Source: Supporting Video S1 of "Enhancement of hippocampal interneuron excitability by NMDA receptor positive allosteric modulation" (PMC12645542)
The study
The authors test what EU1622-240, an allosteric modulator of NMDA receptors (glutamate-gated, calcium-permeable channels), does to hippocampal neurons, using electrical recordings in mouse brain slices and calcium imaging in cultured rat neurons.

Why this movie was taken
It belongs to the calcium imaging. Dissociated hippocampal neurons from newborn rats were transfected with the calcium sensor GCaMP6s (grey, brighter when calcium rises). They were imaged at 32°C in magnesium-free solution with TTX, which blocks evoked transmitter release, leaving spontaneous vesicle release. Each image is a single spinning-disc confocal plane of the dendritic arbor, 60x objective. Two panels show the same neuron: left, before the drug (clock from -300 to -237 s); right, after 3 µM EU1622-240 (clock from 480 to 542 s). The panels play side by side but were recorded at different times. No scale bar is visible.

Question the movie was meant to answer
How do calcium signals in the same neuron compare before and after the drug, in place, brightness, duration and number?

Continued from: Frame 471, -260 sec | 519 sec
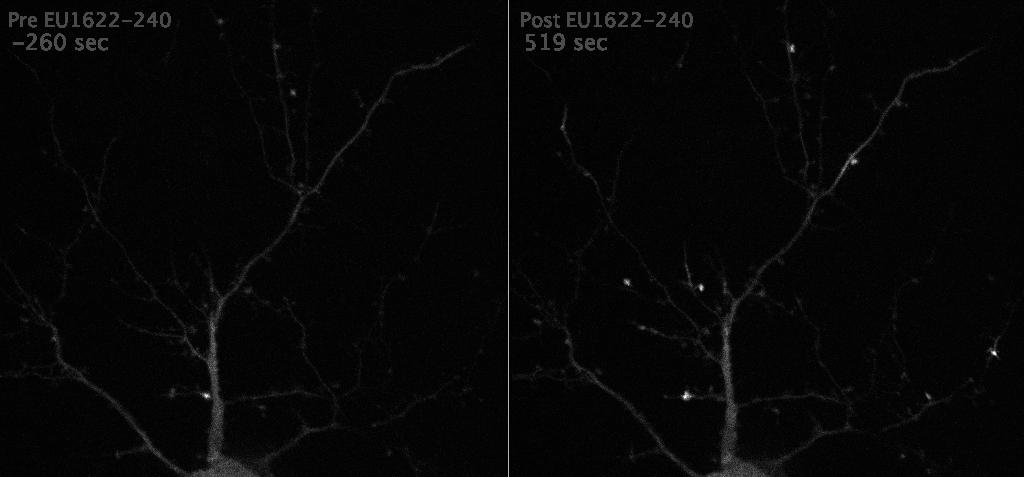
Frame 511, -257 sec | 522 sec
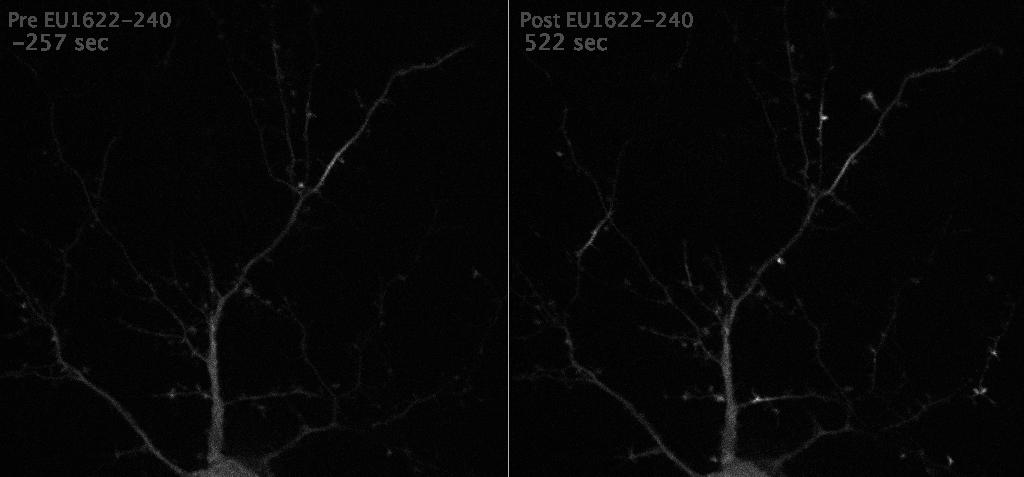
The thick-dendrite hot spot beyond the upper branch point now fires in both conditions, so this site is excitable without EU1622-240. In each panel the shaft brightens abruptly within the last second. After the drug, its neighbouring spine had already faded, and the new glow arises nearer the branch point. This weakens the idea that this spine drives every shaft event; a shaft synapse, voltage-gated channels or stores remain candidates. Before the drug, a spine at the branch point becomes bright only after the shaft.

After the drug, a spot below the left fork stays dimly active for over a second before the adjoining thin shaft suddenly glows, perhaps because of a fresh input. Near the base of the right side branch, a compact site lights and calcium spreads outward, while the primary dendrite stays near rest. The older side-branch heads clear within about two seconds.

Before the drug, two heads on the lowest left side branch overlap for over a second, so neighbouring synapses can also be active together without it.

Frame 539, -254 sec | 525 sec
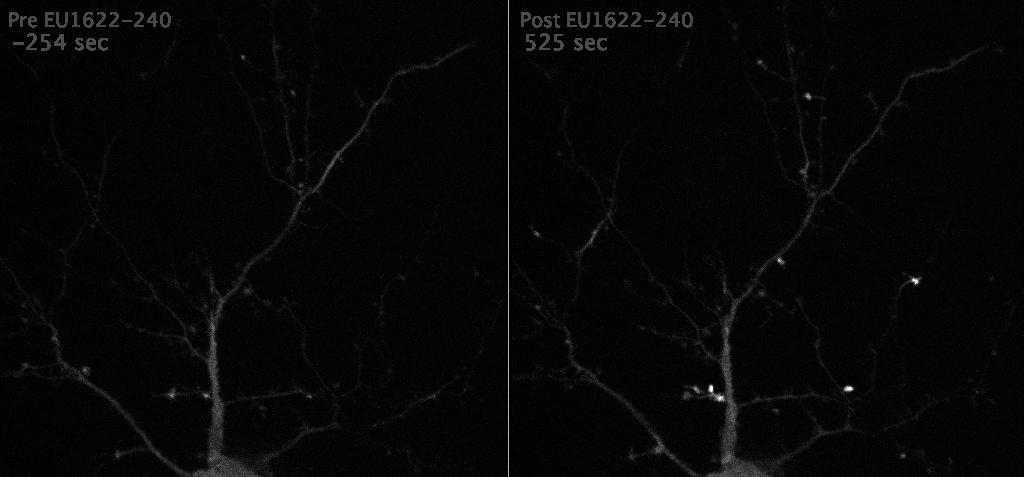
After EU1622-240, calcium builds across a cluster of inputs on the lowest left side branch. One head flares near 523 s and stays very bright, a site at the branch base brightens about a second later, and the outer heads and shaft then glow. Spread, coincident release or both could explain this order. The primary dendrite beside them stays near rest. A distal right-hand tip brightens over about a second as its thin process glows faintly, and another spine flares abruptly at 525 s. The right side-branch base fades meanwhile, whereas the spine above the bend holds its signal for over two seconds.

The thick-dendrite hot spot shows that events there are not always longer with the drug: the treated glow falls to half within about a second and is nearly gone by 524 s, and the untreated one falls at a similar pace. The untreated shaft then rises again near -255.5 s, so its glow lasts to -254 s because the site fired twice. Two thin upper branches show signals at matching sites in both panels, dimmer before the drug; the untreated events are caught late, so their peaks may be missed.

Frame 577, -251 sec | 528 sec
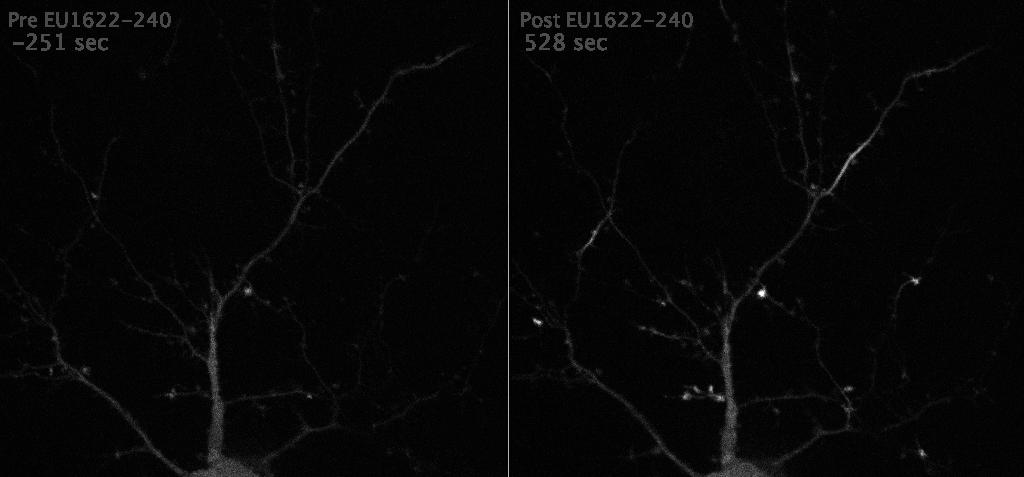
After EU1622-240, the thick-dendrite hot spot beyond the upper branch point fires again, only a few seconds after its last event. The shaft brightens abruptly near 526 s with no bright spine beforehand; the glow then spreads both ways along the dendrite and weakens, yet is still raised two seconds later. The branch-point spine lights only afterward, the same order as in the untreated event. This favours a source in the shaft itself, perhaps a shaft synapse amplified by channels or stores, and the longer glow shows how much events vary at this site.

The bend spine fires in both conditions, at moderate brightness from about -252 s and strongly by 528 s. That fits potentiation, but the treated peak may not have been reached. A far-left spine flares by 527 s, while the lowest side-branch cluster and lower-right spine dim by 528 s, so clearance continues alongside recruitment.

Before the drug, the outer head on the lowest side branch, already weakly active, jumps to a brighter level near -254 s and fades over about two seconds, a second input on top of the first. The thick dendrite returns to rest.

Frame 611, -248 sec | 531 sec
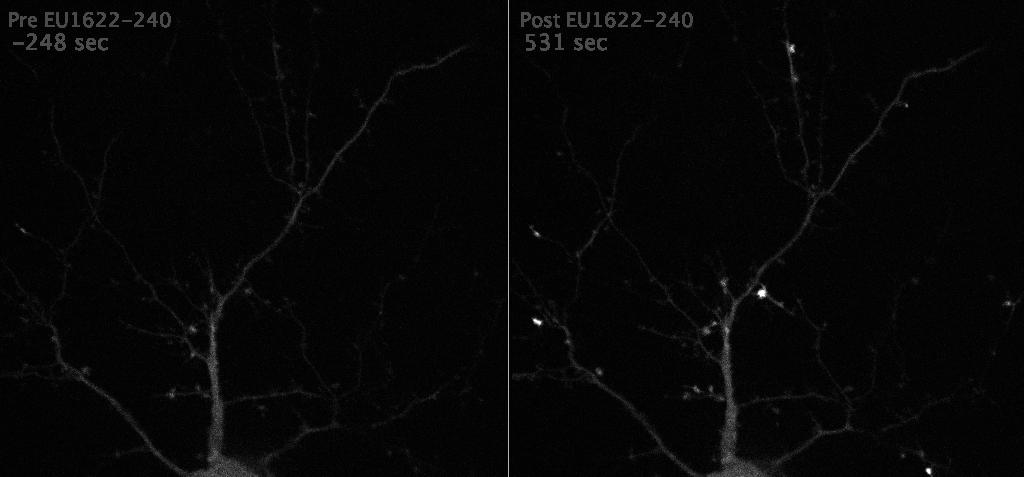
After EU1622-240, the bend spine holds calcium far longer than in its untreated event, the clearest same-site contrast so far. Before the drug, its moderate signal fades to near rest by about -250 s; after it, the head stays near maximal throughout and the adjoining thin process glows, while the primary dendrite does not. Prolonged receptor opening fits, but repeated release is also possible: the far-left treated spine dims near 529 s, then flares again by 530 s, showing that one synapse can be re-excited within about a second.

A spine on the outer left branch fires in both conditions, brighter after the drug, yet dims over one to two seconds in both, so longer signals are not universal. The thick-dendrite hot spot and the glowing shaft below the left fork sink toward rest as a spine high on a thin branch and, by 531 s, a lower-right spine light up.

Before the drug, a head at the lowest side-branch base flashes near -250 s and fades within a second.

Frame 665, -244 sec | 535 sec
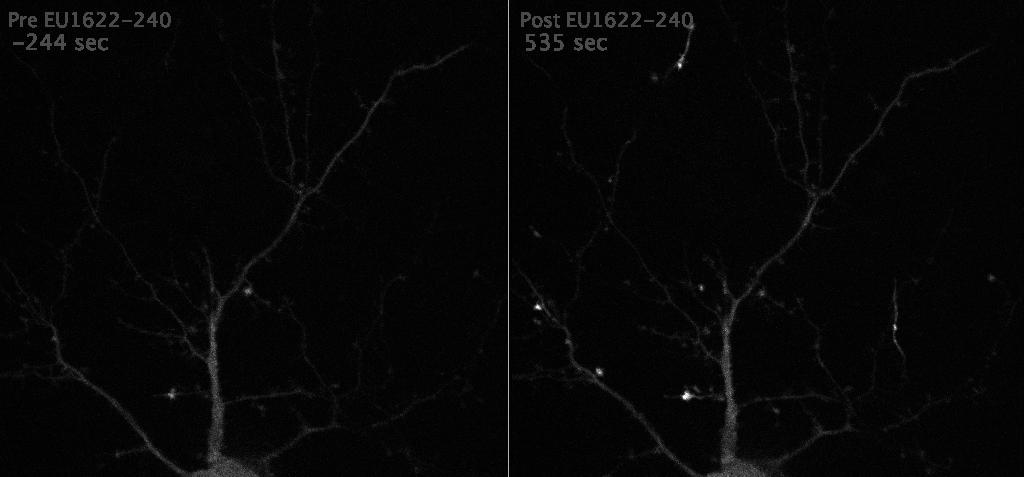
After EU1622-240, neighbouring synapses take over from one another as earlier calcium clears. At the far left, a second head lights beside the bright spine near 532.5 s and holds to 535 s while the first fades, and the adjoining shaft glows from about 533 s. The two heads are clearly separate, and the first one had fired twice before its neighbour lit, so release recurs at single synapses as well as passing between them. The bend spine finally declines over about two seconds, whereas a lower-left dendrite spine brightens by 532 s and holds for roughly three seconds with no obvious shaft glow, so its neck probably retains much of the calcium.

On two distal thin processes, a compact site and the process beside it brighten within about a second; little volume there dilutes the entry.

The outer head on the lowest left side branch fires in both conditions, brighter after the drug, consistent with potentiation, but the untreated event has only just begun. The untreated bend spine also fires again, and one spine near the soma flashes at -247 s and fades over about two seconds.

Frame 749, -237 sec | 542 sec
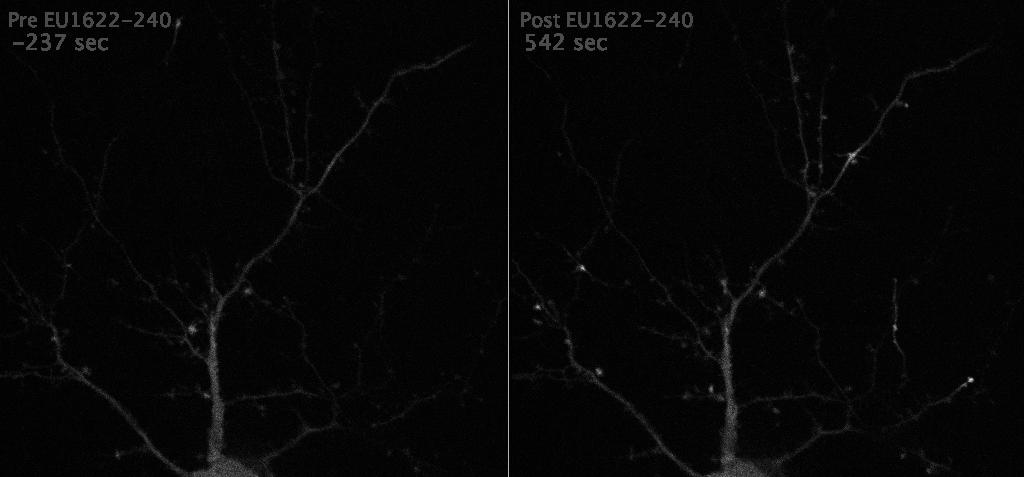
After EU1622-240, synapses keep firing over one another to the end of the recording, and two same-site comparisons now favour stronger or longer calcium entry with the drug. The outer head on the lowest left side branch stays very bright until about 536 s before fading, whereas its untreated event, which I left open as just beginning, dims without reaching that level. The bend spine fires again by 538 s, holds for about three seconds and then drops within about a second, while its untreated signal is largely gone by -243 s.

One distal right-hand process stays bright for the full seven seconds, so entry there is prolonged or repeated. As the outer head fades, a site at that branch's base lights briefly.

The hot spot glows in both final frames, with a bright spine-like site only after the drug. Untreated events remain sparse, including a brief side-branch shaft glow. Across the movie, the drug panel shows more overlap and often longer signals at many of the same sites, but not uniformly, and the primary dendrite and soma show no clear cell-wide rise.

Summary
This neuron cannot fire sodium spikes, so its synapses run on random release of single vesicles. Without magnesium, glutamate can open NMDA receptors at rest. GCaMP6s shows the resulting calcium as compact signals, mostly in spines.

Before EU1622-240 (-300 to -237 s), sparse sites light, about three to four at once, typically for 1.4 s at half height. Some events are strong, and calcium occasionally enters the shaft, including the lower right dendrite (-281 s) and the upper thick dendrite (-258 s).

After it (480 to 542 s), about 17 sites are active at any moment and new ones fire before older signals clear. Calcium often spreads along thin shafts, enters the lower left dendrite (503–506 s) and lower right dendrite (485 and 509 s), and returns to the upper thick dendrite. Some spines hold calcium for three to five seconds while neighbours clear. The primary dendrite and soma show no clear transient rise, so dilution and extrusion probably keep these signals local.

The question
In this neuron, signals become more numerous, brighter and longer, at many of the same places. Counted at 125 sites, events rise from 104 to 307 per minute-long recording. Median duration at half height goes from 1.4 to 2.0 s, and events over three seconds from 3% to 26%. Events of equal brightness also last longer after the drug, so the longer duration is not just a consequence of size. Of 43 sites active in both, 79% have brighter and 79% have longer typical events; 74 sites fire only after the drug and 6 only before. The bend spine fires seven times before, none longer than about two seconds, and holds for up to 5.6 s after.

The effect is not uniform: the outer-left spine nearly matches its treated peak before the drug (-284 s), and the hot-spot event near 522 s was no longer than the untreated one.

This is one neuron without a vehicle control. Treated peaks often reach the display ceiling, so their brightness is understated. Extra events could be weak releases made detectable, or more release. In the companion movie, another neuron's events rise with the drug and almost vanish when APV and MK-801 are added, so they need NMDA receptors.

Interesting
First, the upper thick dendrite lights at two adjacent stretches, one near 485 s and one, on the branch-point side of a spine, near 493, 522 and 526 s and untreated (-258 s). That spine stays bright from 514 to 521 s with only weak shaft glow, so it is probably not the main driver. A shaft synapse, an out-of-focus spine or store release could be. Published work disagrees on stores: blocking them left miniature spine signals unchanged in one study (PMC6541874) but reduced dendritic ones in another (PMC4534843). Confidence is high that it recurs, low on the source. Test with volumetric imaging, store and calcium-channel blockers, and synaptic staining.

Second, some treated heads plateau for seconds (498–502 s, 528–531 s) while others clear at ordinary speed. Receptor subunits or spine necks may set duration synapse by synapse. Confidence is moderate, since repeated release or saturation could mimic this. Test with single-spine glutamate uncaging, a low-affinity calcium sensor and iGluSnFR.

Third, neighbouring heads on the lowest left side branch are repeatedly active together (480, 515 and 523–525 s), and overlap before the drug near -259 s. They could share an axon or be coupled by calcium spread. Confidence is low, because chance is possible. Test by shuffling event times and imaging glutamate alongside calcium.

